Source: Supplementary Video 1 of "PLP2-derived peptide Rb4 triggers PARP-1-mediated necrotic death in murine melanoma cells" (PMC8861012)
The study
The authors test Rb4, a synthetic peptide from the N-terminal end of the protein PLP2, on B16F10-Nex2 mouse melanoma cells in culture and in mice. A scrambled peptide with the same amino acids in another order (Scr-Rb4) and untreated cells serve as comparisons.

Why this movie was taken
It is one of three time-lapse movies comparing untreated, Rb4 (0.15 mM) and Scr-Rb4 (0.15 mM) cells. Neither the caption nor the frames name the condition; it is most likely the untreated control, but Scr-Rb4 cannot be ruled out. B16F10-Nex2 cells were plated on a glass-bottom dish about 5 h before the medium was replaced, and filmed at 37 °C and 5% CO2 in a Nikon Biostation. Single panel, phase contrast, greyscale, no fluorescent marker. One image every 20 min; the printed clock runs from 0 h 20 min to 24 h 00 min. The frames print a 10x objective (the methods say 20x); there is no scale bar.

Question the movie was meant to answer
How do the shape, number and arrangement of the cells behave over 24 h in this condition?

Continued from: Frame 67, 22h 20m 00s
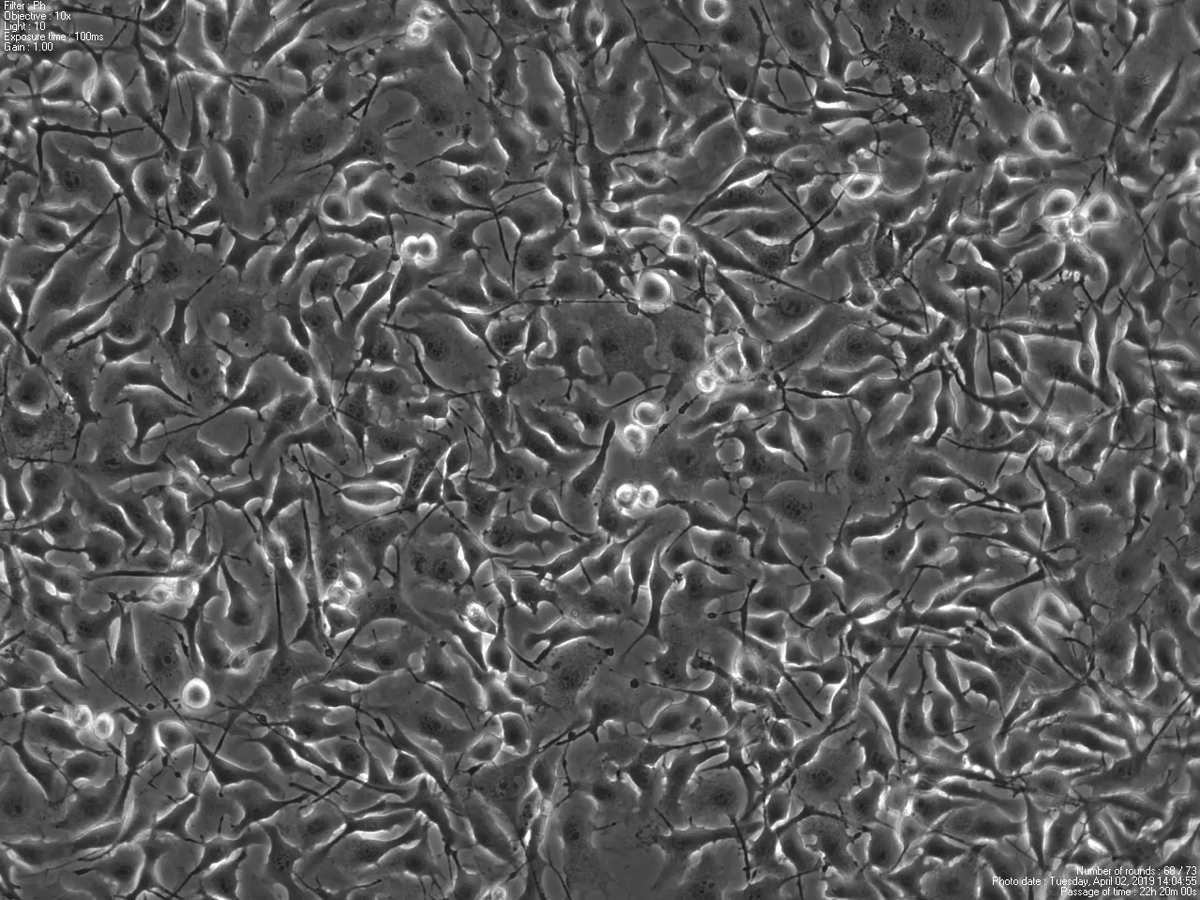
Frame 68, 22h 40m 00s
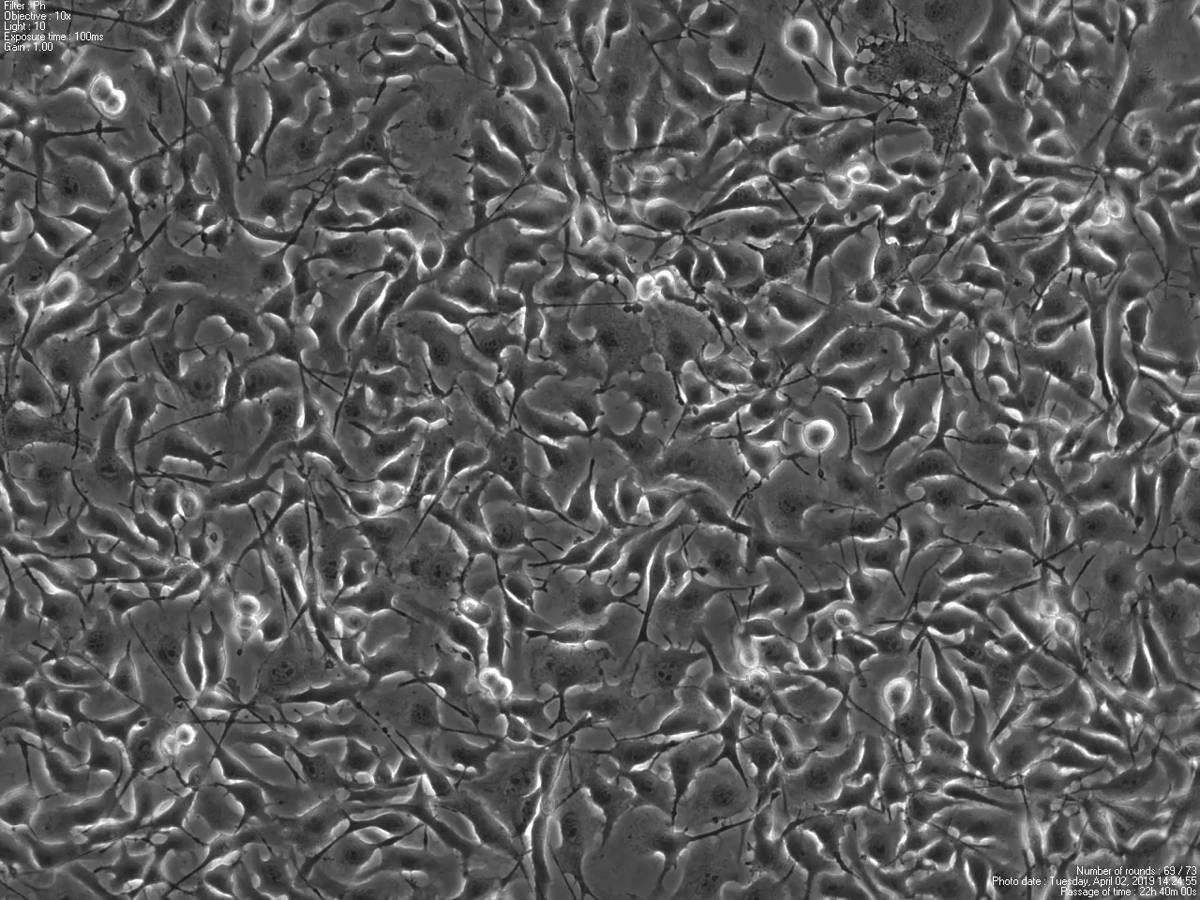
The melanoma cells complete another round of mitosis in a layer with little bare glass left. A round cell just above the two broad central daughters is a doublet by 22 h 40, while the two bright pairs below them are gone, with spread cells covering both sites. Near the upper left corner, a cell drawing in at 22 h 20 is also paired now.

To the right of the centre, a bright sphere stands where only flat cells lay 20 minutes earlier, with thin threads around it. The cell has probably entered mitosis, releasing adhesions and stiffening its cortex, and the threads may be retraction fibres, although neighbours' processes look similar.

The broad central daughters remain flat and side by side with clear nuclei, further supporting division over detachment. Near the upper edge, the two granular daughters also stay flat, separated by a row of small bright gaps that may be openings between them or blebs. Their margins remain spiky and neighbours' processes cross the lower one, so crowding probably limits how far it can spread.

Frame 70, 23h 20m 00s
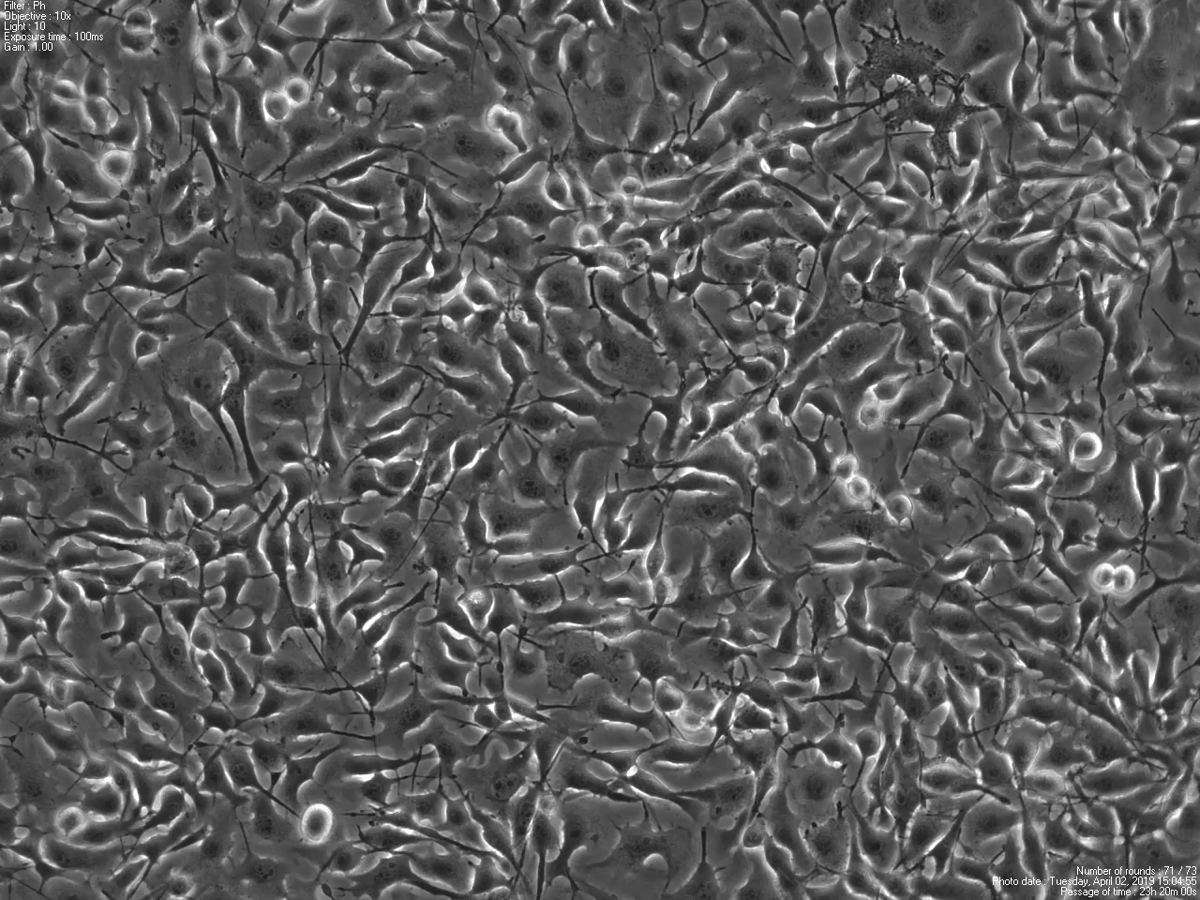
The melanoma cells still divide and readhere within 20 to 40 minutes, even in this nearly full layer. The sphere right of the centre at 22 h 40 has probably divided: by 23 h a small bright body and a darker, flatter one lie there, and both have lost that form by 23 h 20. Around it, one doublet flattens, while two round cells of 23 h become pairs, one already partly respread. Mitotic cells evidently keep enough room, probably by rising above neighbours as their cortex stiffens.

Other cells enter as these leave. Toward the upper left, a round cell at 23 h is a clear doublet by 23 h 20, and fresh spheres appear there and lower down. The pair in the upper left corner respreads more slowly, still round at 23 h.

Near the upper edge, the upper granular daughter stays flat with a spiky margin, while the lower one narrows as neighbours' processes cross it. Contraction or squeezing by the crowd explains this; neither has detached, and damage to the lower one cannot be excluded.

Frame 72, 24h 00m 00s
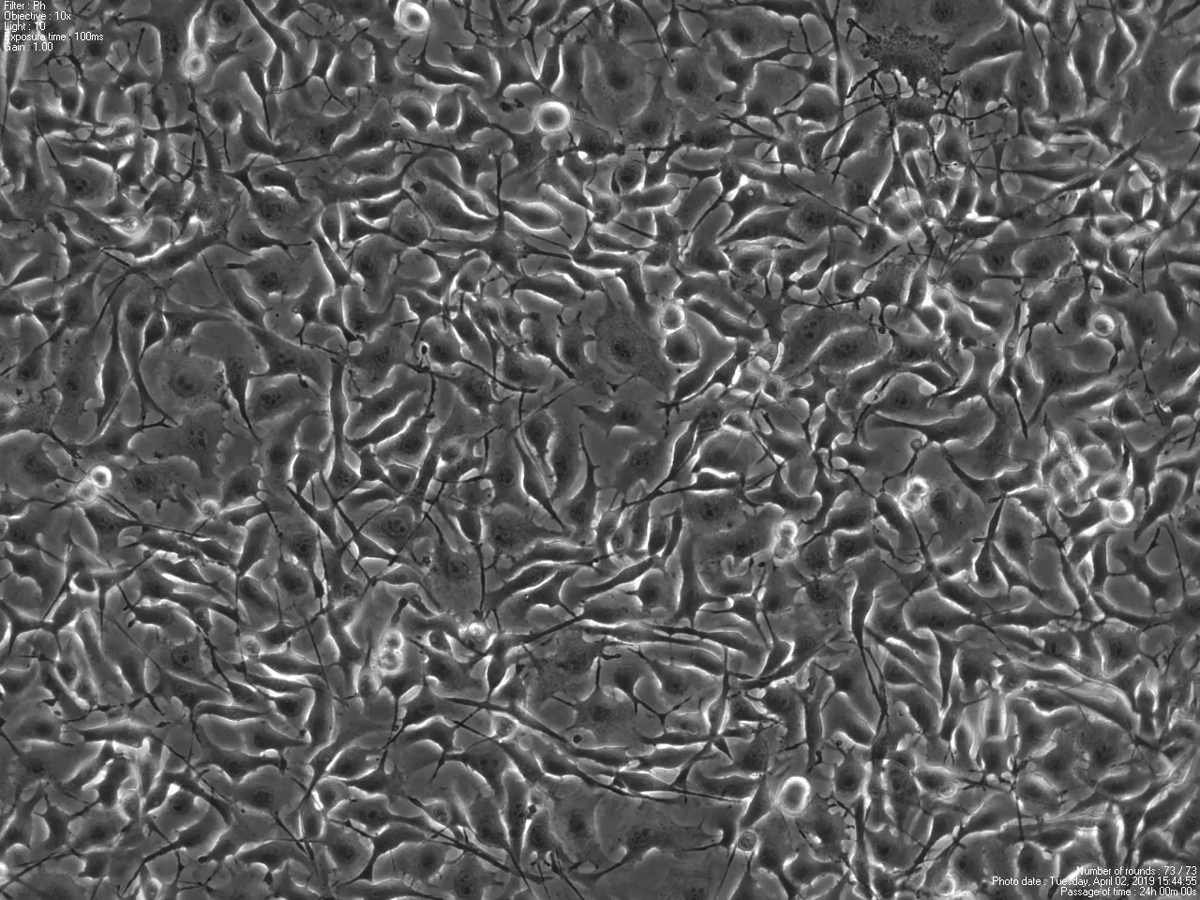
The melanoma cells end the film still cycling in a nearly continuous layer. Toward the lower left, a cell round at 23 h 20 is a pair by 23 h 40 and no longer bright by 24 h. Just right of centre, a large sphere rises among flat cells by 23 h 40 and is an uneven pair 20 minutes later. Pace varies: a smaller round cell farther right stays single at 23 h 40 and looks paired only at 24 h, perhaps because its spindle checkpoint was satisfied later. New spheres near the upper edge and lower right suggest further entries into mitosis.

Both granular daughters near the upper edge are still attached, the upper one flat and the lower one narrow and overlain by branched threads, so the split has held for over two hours. The granular body left of centre remains with its small host cell.

Over 24 h, sparse polygons and spindles have become a crowded, interwoven layer, mainly through division and migration, and none of the odd cells followed closely is seen to die. That fits an untreated baseline, but cannot exclude Scr-Rb4.

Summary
The melanoma cells fill the glass through repeated adhesion, migration and division. At 20 min they were sparse, flattened polygons and short spindles. By 3 h 20 min most had become long spindles or branched cells, probably as actin-driven fronts advanced while adhesions released slowly at the rear. Bare glass fell from about 45% of the field to about 26% by 3 h 20 min, 9% by 9 h and 4% by 11 h 40 min, and no sizeable opening was left by 18 h.

To divide, cells drew in, rounded, split and usually respread within 20 to 40 min. They kept doing so among tightly packed neighbours up to 24 h, with clusters of mitoses around 13 h 40 min, 14 h 20 min and 19 h 20 min that may be chance. Broad, flat cells moved little but still divided. No death was clearly seen: the odd cells followed closely, one long rounded, one carrying a granular body and one ragged, all respread or divided.

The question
The movie answers it clearly in description, but only partly as a test of the condition. Shape changes from compact to elongated and branched (20 min to 3 h 20 min), and this mixture, with some broad, flat cells, persists to 24 h. Cell number rises roughly three- to fourfold by eye in a central area; visible divisions contribute throughout, though arrivals from outside may add to it. Arrangement changes from separate clusters (20 min) through a loose network with gaps (11 h 40 min) to a crowded, interwoven layer (18 h to 24 h). In one companion movie the cells instead round up and clump and about half the glass stays bare to the end; in the other they elongate and fill the field as here. The rounding movie is probably the Rb4 one, so this is untreated or Scr-Rb4, and the pictures do not say which.

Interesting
First, one cell carried a granular sphere beside a clear, crescent-like space, probably an engulfed neighbour in a vacuole. The sphere shrank, yet its host split at 6 h 20 min and, if it is the same host, again by 19 h 40 min, about 13 h later, passing the body to one daughter. Cell-in-cell structures are known in other cancers (PMC6490704). Engulfment is fairly likely but unmarked; membrane and lysosome dyes would test it. A neighbour stayed rounded from about 7 h to 14 h, then respread, apparently with two nuclei; a histone marker would show whether it left mitosis without cytokinesis.

Second, strongly anchored cells still cycle. The broad central cell drew in by 21 h 20 min and gave two nucleated halves by 22 h; the ragged, granular cell near the upper edge rounded at 21 h and was two apposed cells by 21 h 20 min. They may be polyploid, unusually adhesive or pigmented; DNA content, vinculin staining and brightfield for melanin could tell.

Third, most cells elongated within about 3 h. The change is clear, its cause unknown: fresh medium, warming or continuing recovery from plating could favour Rac-driven protrusion. Conditioned versus fresh medium, longer equilibration before filming, and a Rac reporter or inhibitor would test this.

